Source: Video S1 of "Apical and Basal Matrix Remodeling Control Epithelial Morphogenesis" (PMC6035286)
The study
The authors ask how Drosophila limb epithelia change shape in the first hours after puparium formation (APF), and test what the extracellular matrix, proteases and Myosin-II do in it.

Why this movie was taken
It is part of the basic description of the wing. Wing discs expressing E-cad-GFP (E-cadherin, marks cell junctions; shown in grey) were dissected from the puparium and cultured ex vivo; no inhibitor or other treatment is mentioned. Two panels: top, a wing filmed from 4 h 30 min APF; bottom, filmed from 6 h APF, with a phase name given by the authors printed on it. Whether both panels show the same wing is not stated. Each panel has its own clock starting at 00:00 (read as h:min); the bottom one runs to 02:40, while the top panel ends earlier and is black in the last frame. Methods give about 50 confocal sections, 1 to 2 µm apart, every 5 min at room temperature. Scale bar 50 µm.

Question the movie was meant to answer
How do the length, width and overall outline of the wing change, if at all, during each of the two filmed periods?

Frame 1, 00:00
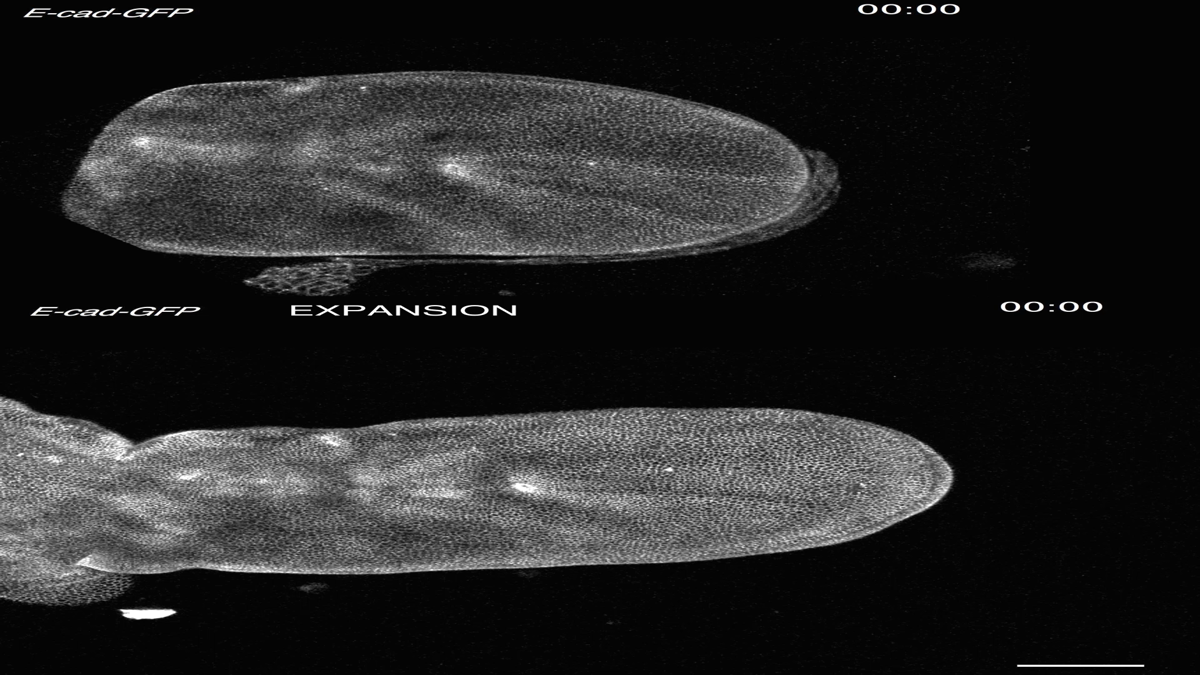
The wing is a flattened epithelial sac formed by eversion of the larval disc. Its dorsal and ventral sheets have their apical faces outward and their basal faces toward each other. E-cad-GFP marks the adherens junctions near each cell's apex, outlining the cells and the organ's contour. An apical matrix containing Dumpy covers the sac, and basal matrix containing collagen IV and laminin lines its inside (PMC7063672). In this kind of tissue, Myosin-II tension, cell rearrangement and cell flattening can reshape the sheet, while matrix attachment resists these changes until proteases loosen it. The movie asks what untreated wings do in two successive windows; it does not itself test those mechanisms.

At 4 h 30 min APF the blade is a broad, blunt oval. A net of much larger cells by one margin and a loose layer around the tip are probably peripodial remnants. The 6 h APF wing is more strap-like, longer relative to its width, and has a constriction near its base, probably toward the hinge. That suggests narrowing and lengthening between these stages, though the panels may show different wings. The picture appears stretched along the blade, lettering included, so the true organs and cells are probably stubbier than shown; changes over time within one axis are unaffected. Near the tip, junctions form a fine, continuous mesh of small apices, consistent with tightly packed, still tall cells, though height is not visible here. "Expansion" is the authors' name, with no change shown yet.

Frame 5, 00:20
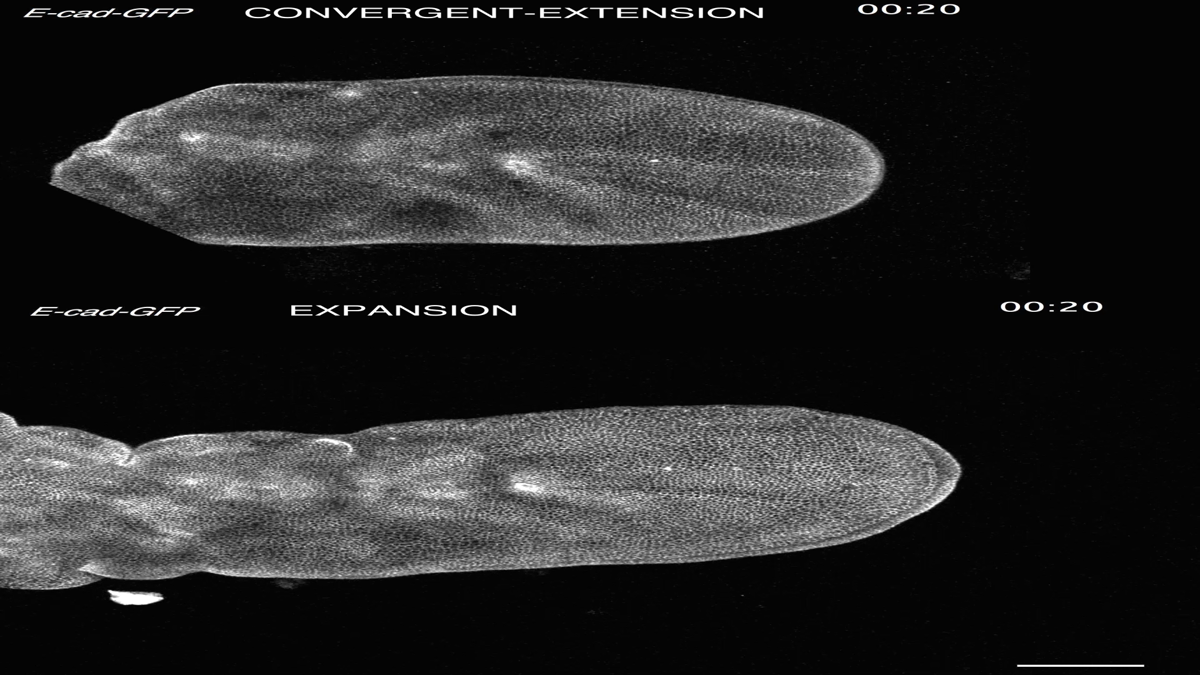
The younger wing has begun to narrow while its tip moves away from its base, the outline change expected of convergent extension, which is also the authors' label for it. The blade loses roughly 7 to 9% of its width, while the distance from a bright landmark near its base to its tip grows by about 4%. Much of the tip's apparent advance is the whole wing sliding, mostly in the first 5 min; true elongation is gradual and clearest after 00:10. The two changes are not in the same place: the tissue narrows all along the blade, but between the base landmark and the distal blade it lengthens by only about 1 to 2%, and most of the added length lies close to the tip. Neighbour exchange and cell elongation under Myosin-II tension are the likely cell-level causes; companion movies of this study from the same stage are presented as showing both, with rosettes, but individual junctions cannot be followed here.

The loose layer around the tip is gone by 00:05 and the large-celled net by 00:10. This fits peripodial remnants detaching, though they may simply have drifted out of the imaged volume.

The 6 h wing keeps nearly the same length and width, so expansion is not yet measurable.

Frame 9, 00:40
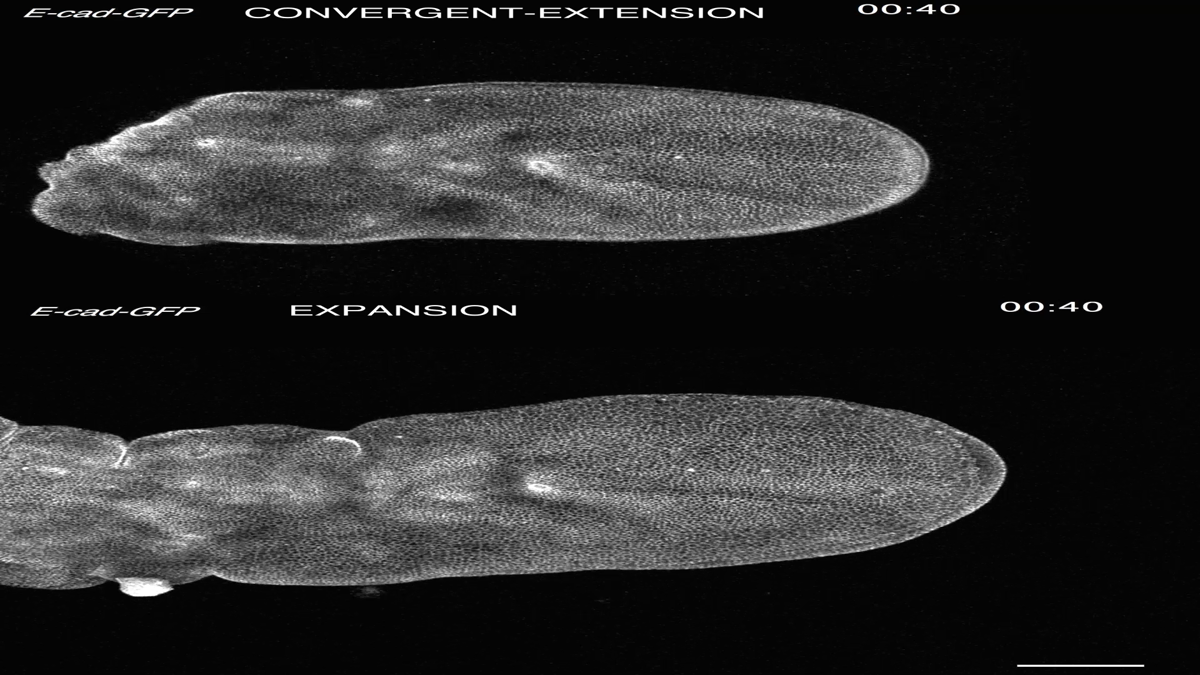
The 6 h wing has now begun to expand: the blade grows in both axes, unlike the younger wing, where length is gained as width is lost. Its distal blade widens by about 10%, and the distance from the bright landmark to the tip rises by about 7%, with most of that gain after 00:25. Landmarks within the blade also separate, by about 6 to 8%, so the sheet itself stretches rather than just sliding; the region toward the hinge changes less. In-plane area therefore rises by nearly a fifth in 20 minutes, too fast for tissue growth. The cells are probably flattening and enlarging their apices, perhaps as matrix attachments loosen, though flattening of the curved sac could add to the apparent area, and cell height is not visible.

The younger wing keeps converging, losing another 5 to 8% of its width, while its base-to-tip length grows by about 6%. Nearly all of that length is added at the tip: the blade between the base landmark and the distal end narrows without measurably lengthening, and a thin lip of cells appears outside the bright rim. Some of this tip gain may be margin cells turning into view. The apices in the blade are packed more closely across its width, with no matching spread along its length, which suggests that cells narrow here rather than only exchange neighbours. The two windows thus show different deformations.

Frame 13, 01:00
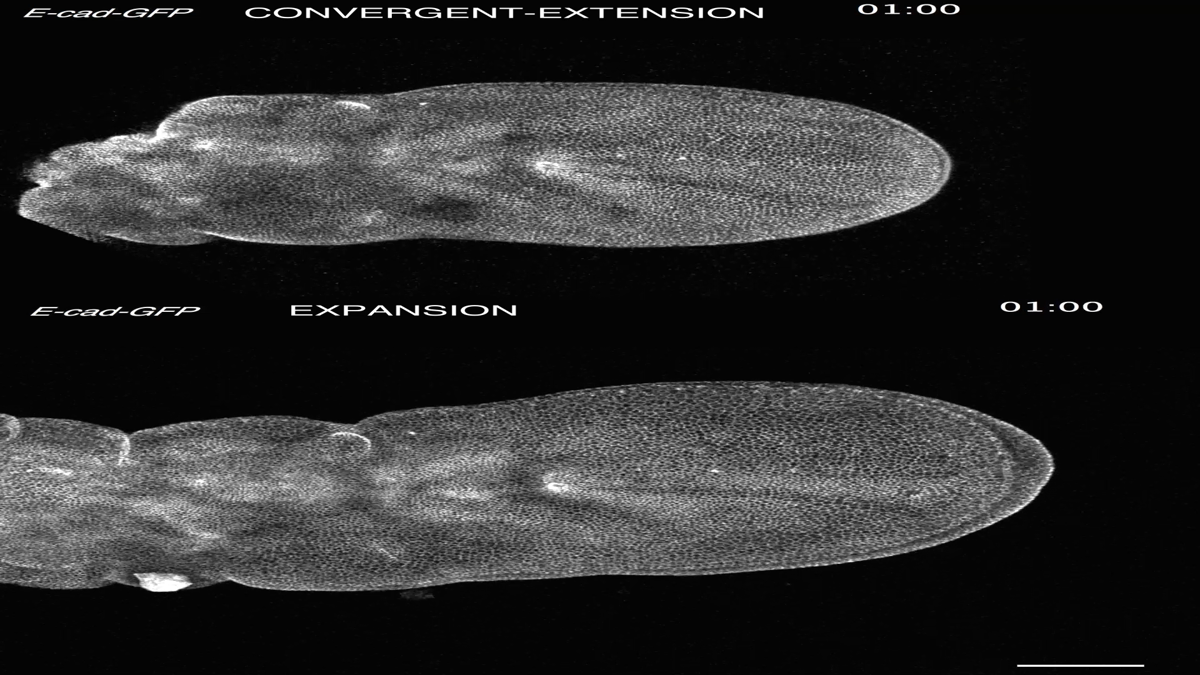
The 6 h wing keeps expanding in both axes at a nearly steady pace, and its apices now show how. Mid-blade width rises by about another 9% and landmark-to-tip length by 6%; the tissue in the distal blade stretches almost equally along and across, by about 5% each way. The blade's E-cad-GFP outlines have opened into larger, clearer polygons without visible gaps, which supports apical enlargement over curvature change alone. This is probably the planar side of columnar cells becoming shorter, although their height is still not seen. Stretch is somewhat greater near the tip, while the folds toward the hinge barely separate, so expansion is regional. A dim crescent inside the distal rim also broadens; it may be margin tissue rolling into view as the sac flattens.

The younger wing is changing mode, but only distally. Narrowing carries on until about 00:50, after which the distal blade widens, ending 3 to 5% wider than at 00:40, while the proximal blade is still about 3% narrower. Base-to-tip length rises by about 4%, again mostly at the tip. Convergence has apparently ended in the distal half, and slight area expansion may be starting there, though a change this small could partly reflect settling of the sac in culture.

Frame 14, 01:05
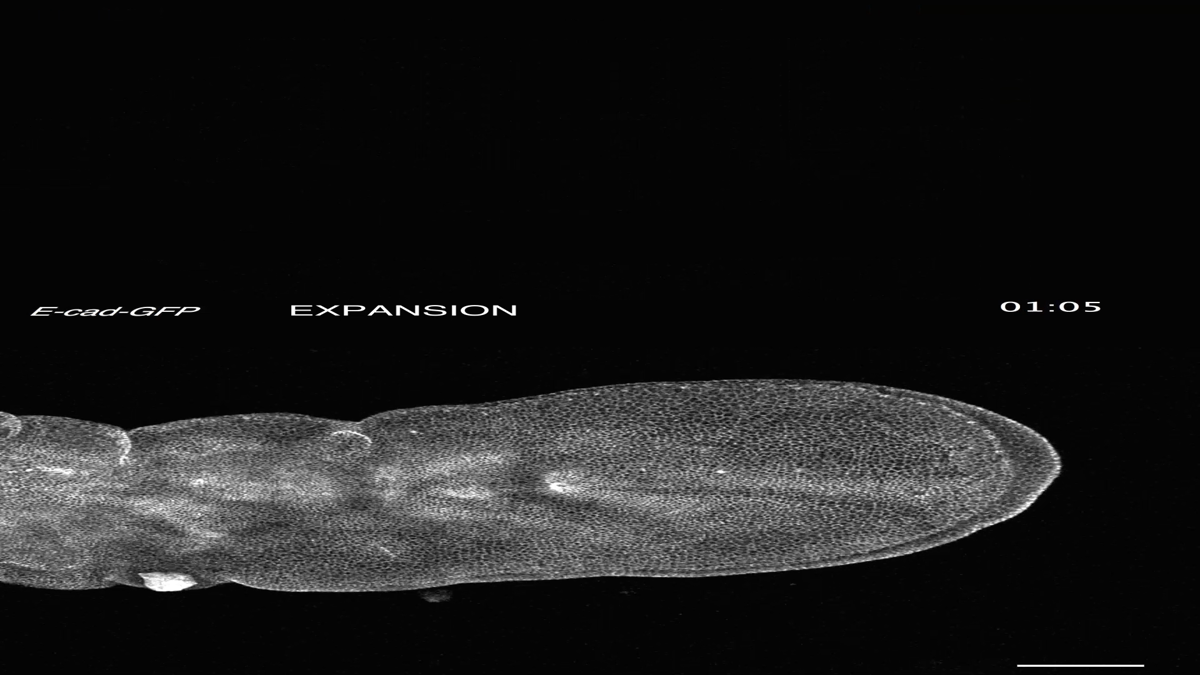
The 6 h wing is still expanding, but this 5-minute step is small. The landmark-to-tip distance rises by no more than about 1% and blade width by 1 to 2%, close to the measurement limit but in line with the earlier trend. The advance is stretch rather than sliding: hinge tissue stays put, the base landmark moves about 1 µm distally, the distal blade about 2 µm and the tip nearly 3 µm. The blade apices remain open polygons in an unbroken E-cad-GFP mesh, so junctions are holding while the sheet spreads. The dim crescent inside the distal rim widens again and reaches further along one margin, probably as more edge tissue turns into view; some of the apparent gain near the tip may therefore be unrolling rather than cell stretch.

The younger wing's recording has ended at about 5 h 30 min APF. It finished about 15% longer from base landmark to tip, mostly by gain at the tip, and clearly narrower than it began. Whether its late distal widening was the onset of expansion cannot be tested here, and the half hour before 6 h APF is not covered.

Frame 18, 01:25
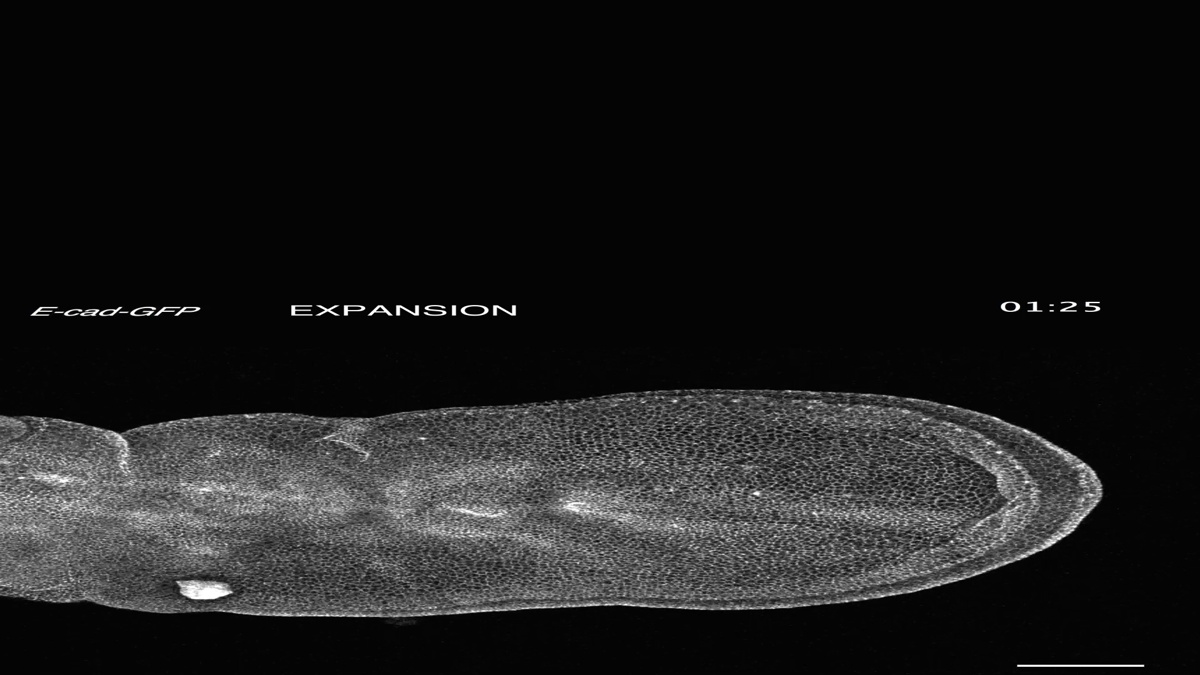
The 6 h wing keeps expanding in both axes, and the spreading now reaches the hinge side. Blade width rises by about 12%, width near the hinge by about 16%, and landmark-to-tip length by about 5%. Near the hinge, length barely changes and the marginal notches shallow, so folded or constricted tissue there is probably being released as well. The gain is not smooth: about half of the blade's widening and most of the hinge's fall in the single step from 01:10 to 01:15, when the wing also shifts bodily sideways. The tissue inside stretches with the outline in that step, but a roll or repositioning of the sample may have contributed. Steps of 1 to 2% resume afterwards.

Apices in the central distal blade enlarge further within an unbroken E-cad-GFP mesh, again fitting cell flattening. A longitudinal band keeps smaller, denser apices, so cells do not open uniformly. Lengthwise stretch has moved: the proximal to mid-blade lengthens by over 10%, while the stretch from there to the tip hardly changes.

From 01:10 a sharp, jagged step separates these large apices from a dense band inside the rim. It could be a fold or overlapping sheets, or the sheet leaving the imaged depth, so smaller cells there cannot be assumed, and my margin-unrolling explanation is less certain.

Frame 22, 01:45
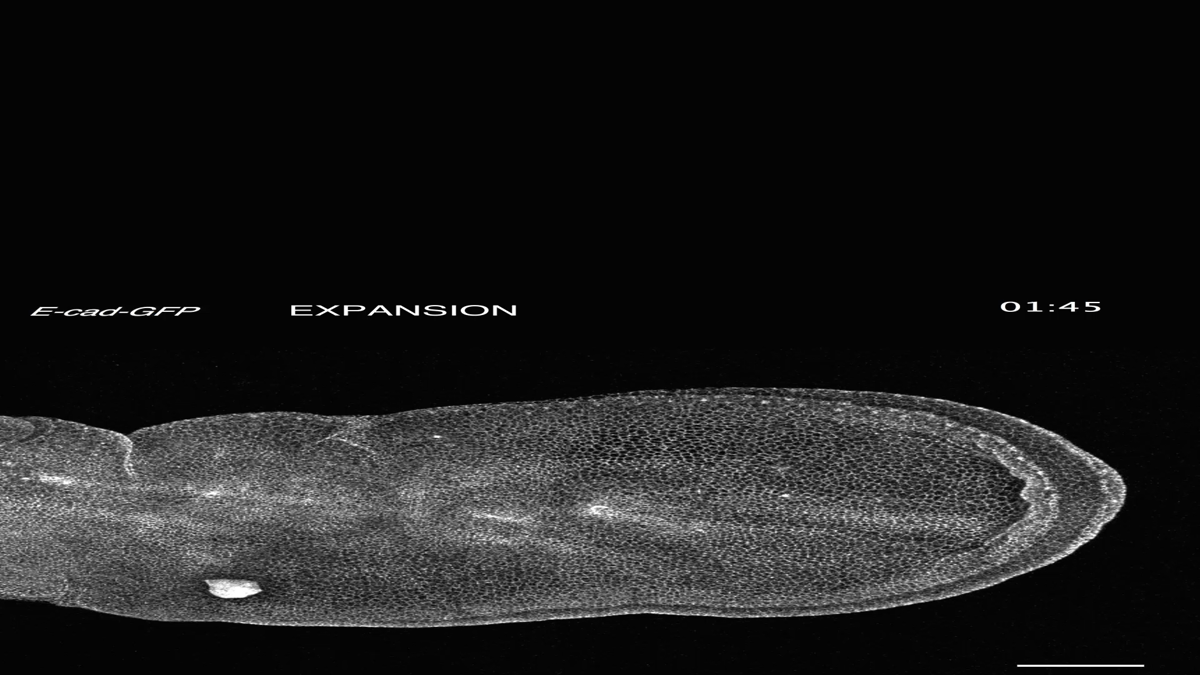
The 6 h wing's expansion is slowing. Mid-blade width rises by about 4% and the proximal blade's by about 5%, against 12% and 16% over the previous interval. Length gain is small and regional: from the notch near the hinge to the tip it is about 2%, with the stretch in the proximal and middle blade. From mid-blade to tip nothing is added. Within the blade the sheet still spreads, by about 3% along and 6% across, so the distal apices, open in an unbroken E-cad-GFP mesh, are probably still enlarging a little; the longitudinal band keeps smaller ones. Cells there may be nearing a limit to flattening or meeting resistance from remaining matrix, but neither is shown.

The base landmark moves with the cells around it, so it is a fair marker of the tissue. The very bright lump near the hinge does not: it moves distally much farther than the hinge tissue it lies over, so it is probably debris or material on another layer.

The jagged step travels with the rim, keeping its distance from the tip, while the tissue just proximal to it advances 2 to 3 µm farther than either. A persistent fold or overlap, with the blade sheet beginning to crowd against it, therefore seems likelier than ongoing margin unrolling.

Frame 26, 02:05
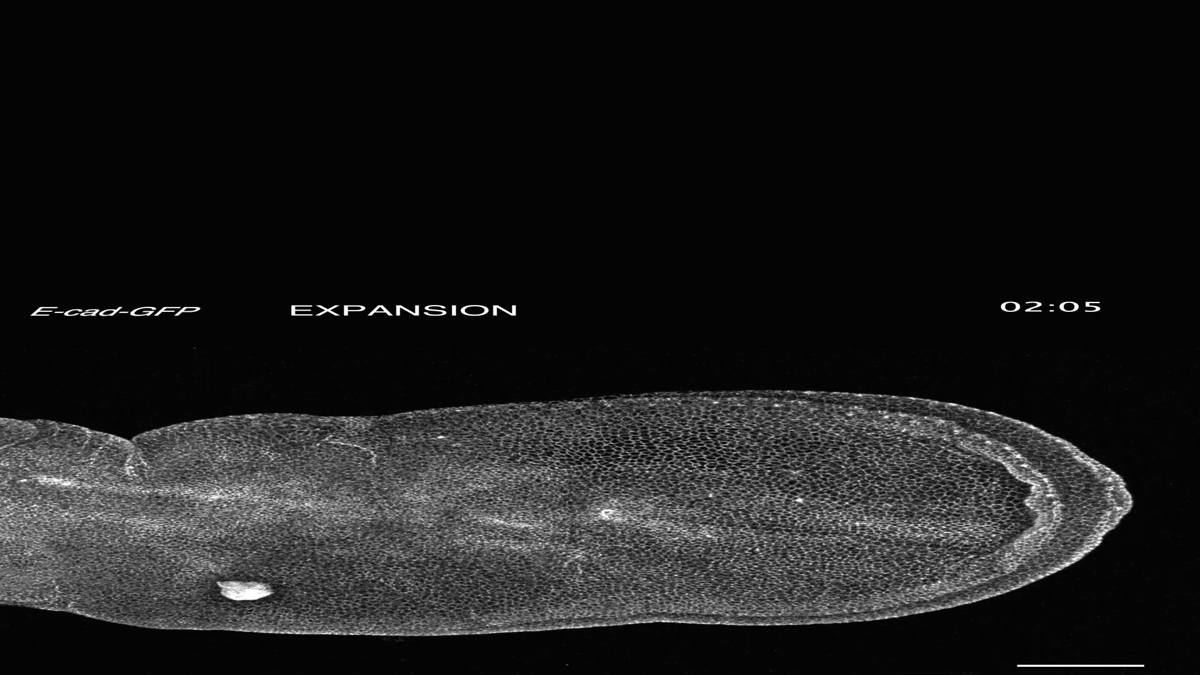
The 6 h wing is now close to a plateau: it still broadens slightly, while its outer length has essentially stopped growing. Blade width rises by only about 2%, and the notch-to-tip distance changes by less than 1%, even though the tip itself slides about 2 µm distally. Within that nearly fixed outline, the tissue is not still. The blade sheet moves distally by about 4 to 6 µm, outpacing the rim and the jagged step, so the stretch between the outer blade spot and the step shortens by a few percent.

The two bright spots and the cell mesh around them move together, so this is movement of the epithelium and not of surface debris. The sheet is probably being pushed toward a margin that no longer advances as fast, and it may be tucking in at the step, which would support a fold there; the step and the rim near the tip look more crinkled by 02:05. Distal apices remain open and unbroken. The blade interior still widens by 4 to 5%, more than the outline, so apices probably enlarge slightly, with cell flattening slowing rather than finished.

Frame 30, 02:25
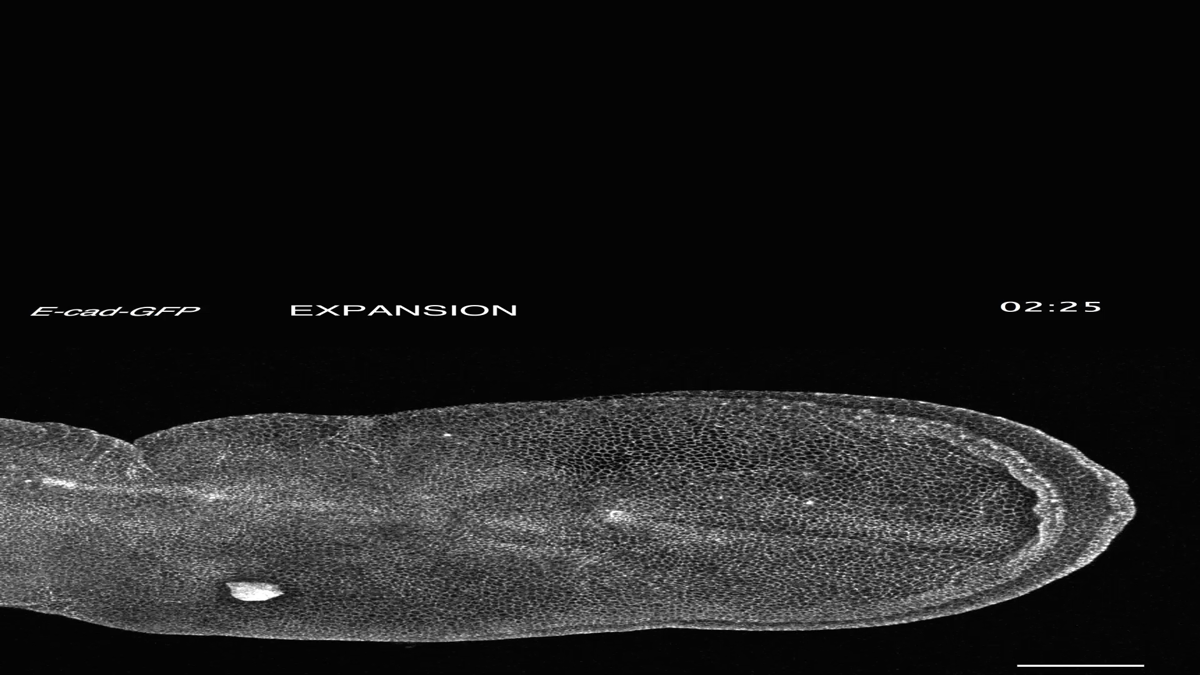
The 6 h wing has essentially stopped lengthening but still widens slowly. The blade gains another 2 to 3% in width, mostly along one margin, while notch-to-tip length does not measurably change. Cells in the blade therefore seem close to the end of their flattening: distal apices remain open in an unbroken E-cad-GFP mesh, without clear further enlargement.

Inside that outline, tissue keeps creeping distally: both blade spots and the cells around them move about 4 µm together, the step about 2 to 3 µm, and the tip only about 1 µm. This graded movement fits a sheet being pushed toward a nearly stationary margin, with some tissue tucking under at the step. Because the two spots keep their spacing, the tissue between them slides rather than stretches. The tucking itself is inferred: tissue passing out of the imaged depth at the step would look similar.

The step and lower tip contour look smoother by 02:25, so the crinkling I noted earlier is not progressive and is weak evidence for compression.

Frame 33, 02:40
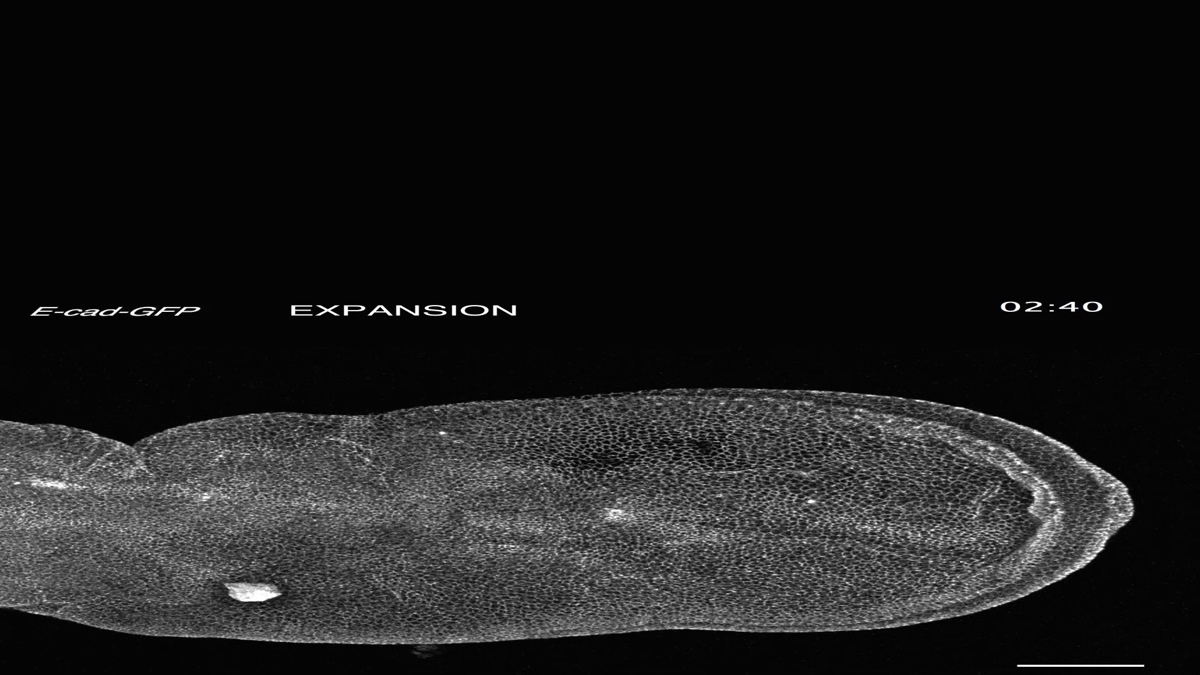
The 6 h wing has reached a near-plateau in both axes. Mid-blade width rises by only about 1%, close to the measurement limit, and notch-to-tip length does not change. The distal creep has also nearly stopped: the blade spots shift by 0.5 µm or less, and neither the step nor the tip advances. This weakens my picture of tissue still being pushed toward the margin, although a short crease just inside the step sharpens and could be slight buckling left from it, or just a change in depth.

Distal apices stay open in an unbroken E-cad-GFP mesh, consistent with flattening being largely complete, though fatigue in culture could also slow it.

By my running estimates, this wing became about half again as wide and roughly a fifth longer, the length being less certain, with most gain before 01:45. The younger wing instead lengthened while narrowing. The movie supports two successive modes, convergent extension then expansion, but does not identify their drivers.

